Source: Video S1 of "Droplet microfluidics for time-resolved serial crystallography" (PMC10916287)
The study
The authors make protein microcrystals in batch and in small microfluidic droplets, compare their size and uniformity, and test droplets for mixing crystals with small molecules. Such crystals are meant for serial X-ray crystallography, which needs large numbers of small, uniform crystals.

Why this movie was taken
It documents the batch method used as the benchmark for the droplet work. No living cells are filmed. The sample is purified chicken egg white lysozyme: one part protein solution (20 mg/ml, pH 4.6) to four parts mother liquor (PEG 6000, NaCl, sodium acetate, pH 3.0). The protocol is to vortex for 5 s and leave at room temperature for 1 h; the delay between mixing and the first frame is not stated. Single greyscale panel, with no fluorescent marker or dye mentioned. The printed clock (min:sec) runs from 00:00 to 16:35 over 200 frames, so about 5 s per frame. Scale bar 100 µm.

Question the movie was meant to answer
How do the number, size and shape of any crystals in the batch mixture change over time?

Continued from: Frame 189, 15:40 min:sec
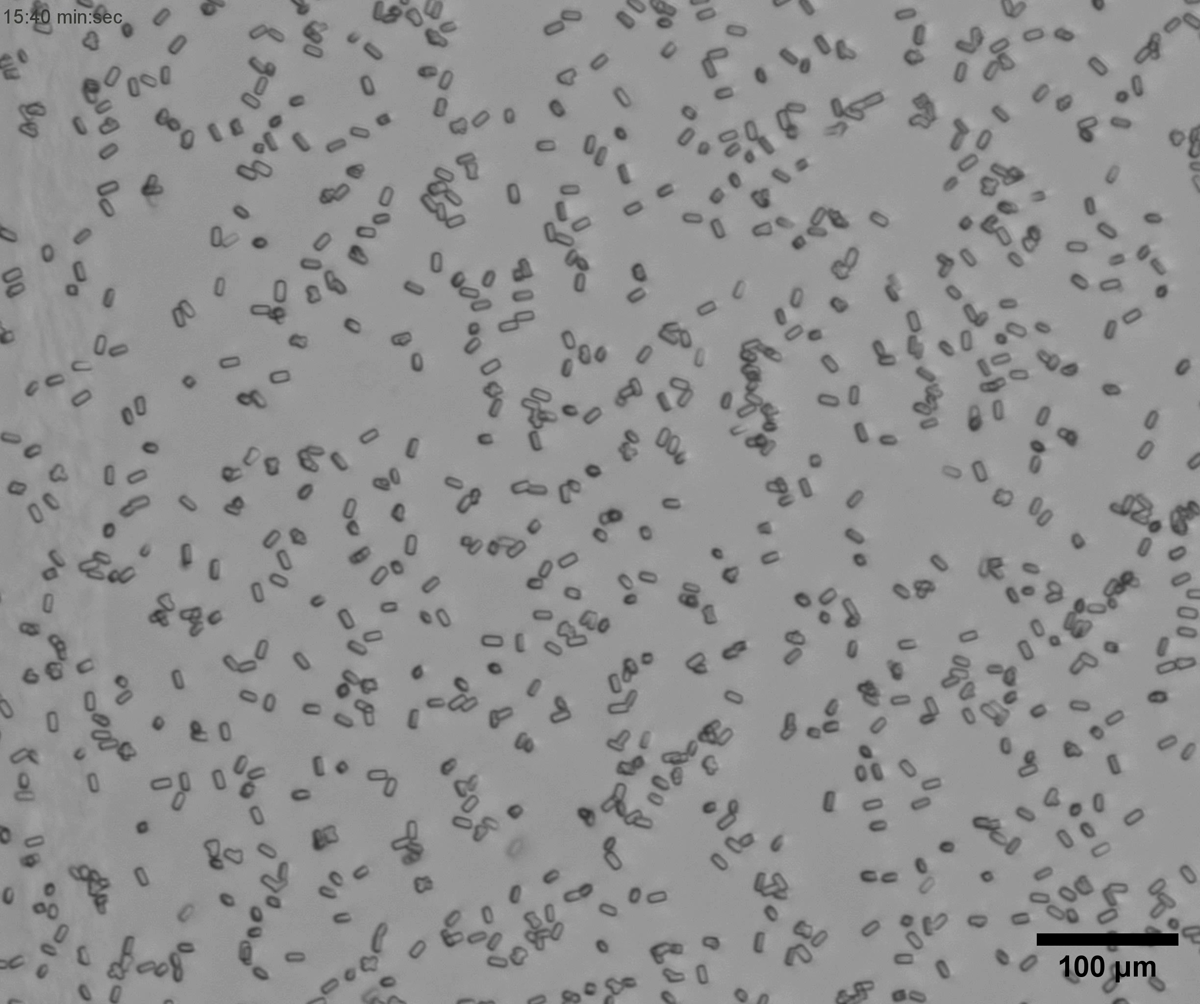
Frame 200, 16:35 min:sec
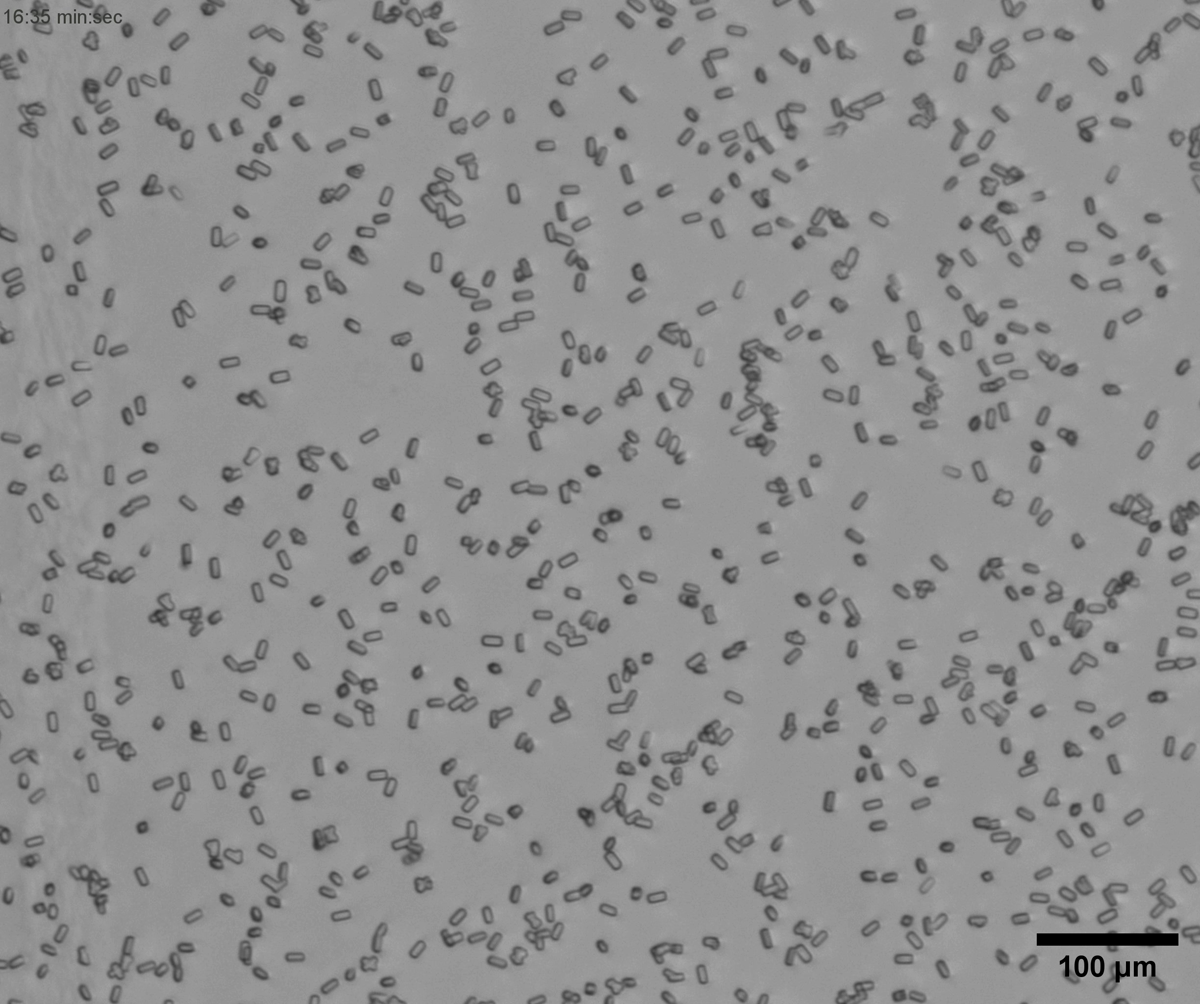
The lysozyme batch has reached a nearly settled state: most crystals rest or stick on the floor, yet they still lengthen, by about 0.1 µm on average over the final 55 seconds. One of the few remaining suspended crystals, a broad blur at 15:40, creeps roughly 14 µm and sharpens into a compact, dark crystal. A few loose contacts still shift. A dark, overlapping pair separates into two rods, and one crystal slides clear of a small clump, so these were not intergrowths; elsewhere, neighbouring rods close up.

Across the movie, growth is fastest early and then slows without stopping. Specks become rods of about 10–13 µm by roughly 6 minutes and about 13–16 µm by the end. Rods fixed to the floor since 06:15 gain about 3 µm in length and 1 µm in width, which would nearly double their volume. The later rise in number comes mainly from settling, so this crowded floor collects crystals from the liquid depth and does not record continuing nucleation. The narrow size range fits shared early nucleation followed by gradual depletion of dissolved protein. Growth has not ended here and probably continues into the rest of the one-hour protocol.

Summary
Lysozyme leaves a supersaturated solution by nucleating, then adding molecules to the new crystals' faces as the protein supply runs down. From other work, salt screens the protein's positive charges and PEG crowds the molecules together. At 00:00 about a hundred specks, a few micrometres or less, are visible. By 02:05 they measure about 5–8 µm, and by 04:10 most are blocks or rods of 7–11 µm. Newcomers match their neighbours' size throughout and few start tiny, so most nuclei probably formed around or before the clock's zero. In a similar NaCl and PEG 6000 recipe at pH 3.0, lysozyme crystals form as soon as the solutions are mixed [PMC12456370].

Growth slows but does not stop. Fixed rods lengthen by about 1 µm per minute between 02:05 and 04:10, about 0.4 near 07:00 and 0.15–0.2 at the end. Those fixed since 06:15 gain about 3 µm, so dissolved protein still exceeds its solubility limit at 16:35. From 06:15, settling and slow flow dominate what is seen. Blurred crystals sharpen at nearly full size, drift, stick, and form or leave clusters. Suspended crystals thin out by 13:35, and almost all rest on the floor by 16:35.

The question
The movie answers partly. Size and shape are the clearest: unfaceted specks at 00:00 become fairly uniform rods of about 10–13 µm by 06:15 and about 13–16 µm by 16:35, more slender because the ends grow faster than the sides. The frames at 02:05 and 04:10 show the change of shape; the later growth appears only when many fixed rods are averaged.

Number is less clear. Crystals in focus rise from about a hundred specks to more than 550 outlines, some of them clusters, but 06:15, 09:10 and 11:45 show that much of the rise is settling from the liquid above. The total formed, and when each nucleated, cannot be read. Nucleation before the first frame is unseen, projected length varies with tilt, and the movie ends with crystals still growing, well before the one-hour protocol does.

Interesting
1. At the end, rods that settled after 11:45 are slightly longer than rods fixed since 07:05 (medians about 14.7 and 13.8 µm). Suspended crystals may have met fresher protein, while settled ones depleted theirs or were shielded by the floor. The difference is measured but its cause is not, because orientation and selective settling could mislead. Tracking crystals in three dimensions, and comparing gently rotated with still batches, would test this.

2. Lysozyme crystals often touch and then separate (08:30, 09:55, 16:35). Loose contact is clear for those pairs; their remaining surface charge may help prevent bonding, but this is a guess. Since the rods are still growing, touching ones could yet become joined. Gently resuspending samples at several salt concentrations and ages would show whether contacts become permanent.

3. Some rods stick while neighbours drift past. Negatively charged glass may bind the positively charged protein faces, if the floor is glass. Two mobility classes are clear, but the cause is not: height above the floor also matters. Comparing coated and bare floors under controlled flow would separate adhesion from height.

